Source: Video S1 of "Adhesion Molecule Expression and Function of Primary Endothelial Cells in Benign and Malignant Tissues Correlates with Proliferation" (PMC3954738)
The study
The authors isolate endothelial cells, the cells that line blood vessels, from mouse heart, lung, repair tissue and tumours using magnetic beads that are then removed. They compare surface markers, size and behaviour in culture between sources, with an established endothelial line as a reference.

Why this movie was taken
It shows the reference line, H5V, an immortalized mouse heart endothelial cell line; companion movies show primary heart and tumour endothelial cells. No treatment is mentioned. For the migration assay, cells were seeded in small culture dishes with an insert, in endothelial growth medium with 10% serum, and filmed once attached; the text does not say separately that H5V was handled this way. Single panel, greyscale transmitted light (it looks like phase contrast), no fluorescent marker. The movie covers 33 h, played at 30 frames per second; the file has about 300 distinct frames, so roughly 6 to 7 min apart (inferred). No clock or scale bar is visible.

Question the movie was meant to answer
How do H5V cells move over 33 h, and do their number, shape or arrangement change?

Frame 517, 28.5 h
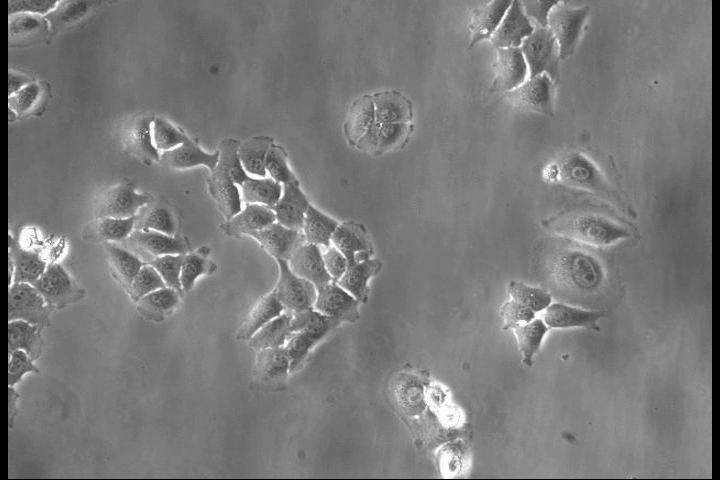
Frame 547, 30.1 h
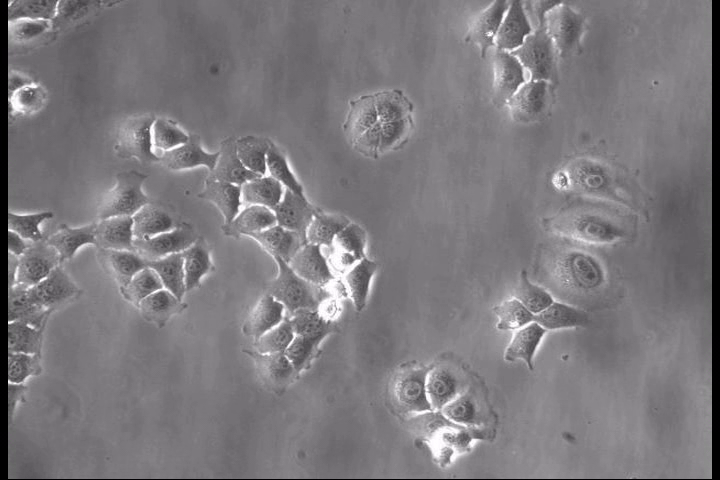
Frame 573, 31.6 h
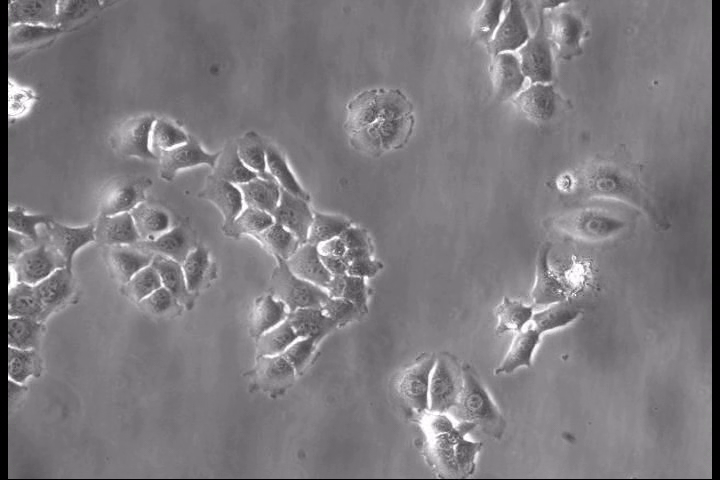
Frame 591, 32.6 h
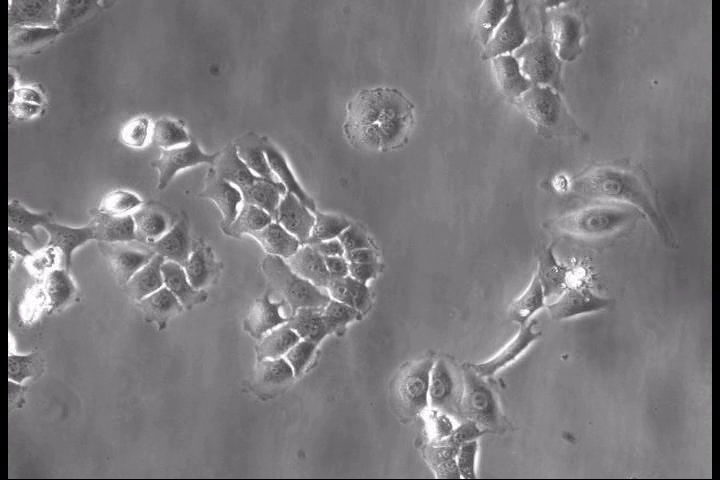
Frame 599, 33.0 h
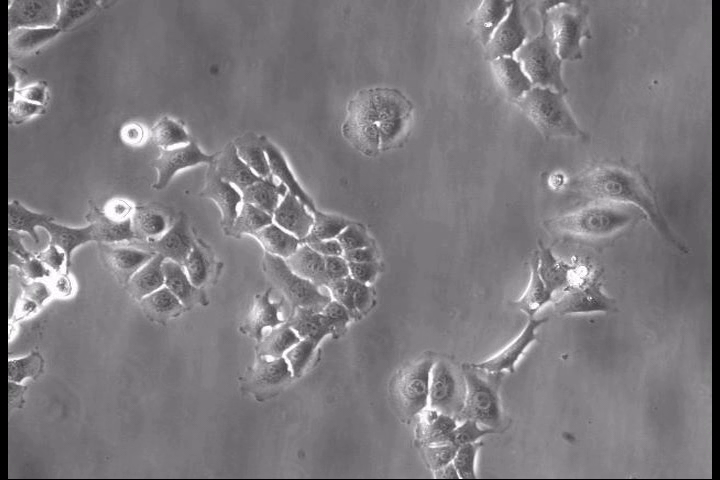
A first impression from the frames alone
The rosette opens and its cells elongate soon after the adjoining cell dies. Until about 30 h the rosette is a compact clone with a tight central junction. Within about an hour of the neighbour's collapse one member reaches alongside the remains, and by 31.6 to 32.0 h the group has elongated with loose central contacts. By 32.6 to 33.0 h some cells flank or underlie the granular mass while another bridges to the bottom group. The timing suggests that death freed substrate, removed a mechanical restraint, or released cues such as ATP or lipids that mobilise neighbours. Clearance of the corpse is also possible, since endothelial cells can engulf apoptotic bodies. The notes mention loosening and the bridge separately but do not propose that the death triggered both. Arms had already begun to extend around 28.5 h, so the causal link is unproven.

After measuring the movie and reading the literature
One stalled cell advances when its neighbour collapses
In the one such event seen, a large flat endothelial cell rounded up and apparently died, and one of the three cells bordering it, whose edge had hardly moved for three hours, began advancing into the vacated space within about ten minutes.

This rests on one event, and the control that would separate freed space from death itself could not be read: beside dividing cells, halos hide the neighbouring fronts. Cause and mechanism are therefore untested.

What is seen is sharp. A large flat endothelial cell is intact at frame 553 and a bright sphere at 554; it then blebs and stays a granular, beaded mass for the remaining 2.5 h. Death is the likely reading, without a marker. The top cell of an adjoining four-cell clone had its edge against that cell's lamella. The edge hardly moved for about three hours (0.04 px per frame), then advanced at 1.74 px per frame; a free fit puts the break at 553, and a second line agrees. Motion in that part of the clone rose about threefold, while the upper neighbour and a separate clone were unchanged. In a comparison across the movie, none of 2,613 overlapping windows jumped as much: the event's ratio is 4.2 and the next largest 3.0. That is a rank, since the event was chosen beforehand and windows are not independent.

The counts narrow the claim. Of three cells bordering the dead cell, one responded promptly. The right cell did not speed up for about 50 min, and the upper neighbour did not move in. The first reader's wider picture is only partly right: the clone's arms extended from about 27.7 h, and its central gap was open, closed and open again, the first opening well before the collapse. The bottom cell bridged away from the corpse toward a group already approaching it. The mother pair had elongated earlier with no death, though another clone stayed compact.

I conclude that the collapse probably triggered one cell's advance, and that lost contact or freed substrate is the simplest reason. Signals from the dying cell remain possible, since three cells end around the remains; no engulfment is seen. The clone's general loosening is more likely ordinary spreading.

The two primary-cell movies gave no clean repeat. The source paper uses this movie only to show that H5V divides; Figures 1 and 7, which include H5V, do not address it. The nearest known result is lamellipodia extended toward apoptotic cells in epithelial sheets (PMC7810754); endothelial cells also protrude about ten minutes after a barrier is lifted (PMC4531316). What is new is only the setting. The test is to kill single cells in sparse culture and compare with removing an inert barrier.

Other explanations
1. Signals from the dying cell (ATP, lipids), about 20% for the prompt advance. For: three cells end around the corpse, the right cell turning toward it from about 570. Against: the upper neighbour does not respond; no reporter.
2. Attraction or clearance of the corpse, about 15% as driver of the late positions. For: cells flank or underlie it. Against: no engulfment by 33 h; a small bright body elsewhere was touched but not cleared in frames 373-453.
3. Coincidence: about 10% for the top-cell advance (against: break at 553, 0 of 2,613 windows as large), but the leading account for the group's opening (arms and gap predate collapse; the mother pair was elongated with no death). Against that: a separate four-cell clone stayed compact from about 24 to 33 h.
4. Abnormal mitosis, not death, about 10%. For: dividing cells here also round up bright. Against: a viewed division respreads in about 1-1.5 h, this mass stays granular 2.5 h. The release reading would survive.
5. Optical artefact, under 10%: the front advances for about 20 frames on two lines, with corpse pixels excluded from the flow.

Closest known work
PMC7810754 (opened, passages), nearest: neighbours of laser-killed apoptotic MDCK cells extend directional lamellipodia toward the dying cell; earlier work it cites reports crawling at low packing density. Same: prompt advance by a touching neighbour. Differs: confluent epithelium.
PMC4531316 (opened, passages): HUVECs released from a micropatterned gel; about half polarise and protrude in about 10 min. Same delay, no death.
PMC2927909 (opened, passages): review; contact suppresses protrusion and a free edge restores it. General mechanism; no dying cell in the passages read.
PMC5712531 (abstract only): endothelial cells can engulf apoptotic cells.
PMC11308913 (abstract only): apoptosis-induced ERK waves.
Left as new: only the setting, one spontaneous collapse in a sparse endothelial line, with selective response by one of three neighbours.

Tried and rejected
- Drift and frozen frames: excluded for this event.
- Whole-rosette flow with a small corpse mask: replaced by a check because debris could inflate it.
- Divisions as freed-substrate controls: blind.
- Other collapses in three movies: the other main-movie candidates viewed were rounding or dividing cells or an old bright body.
- First null test: invalid, event value undefined; redone with a check.
- Literature searches for this event in H5V or sparse endothelium: no same case found.

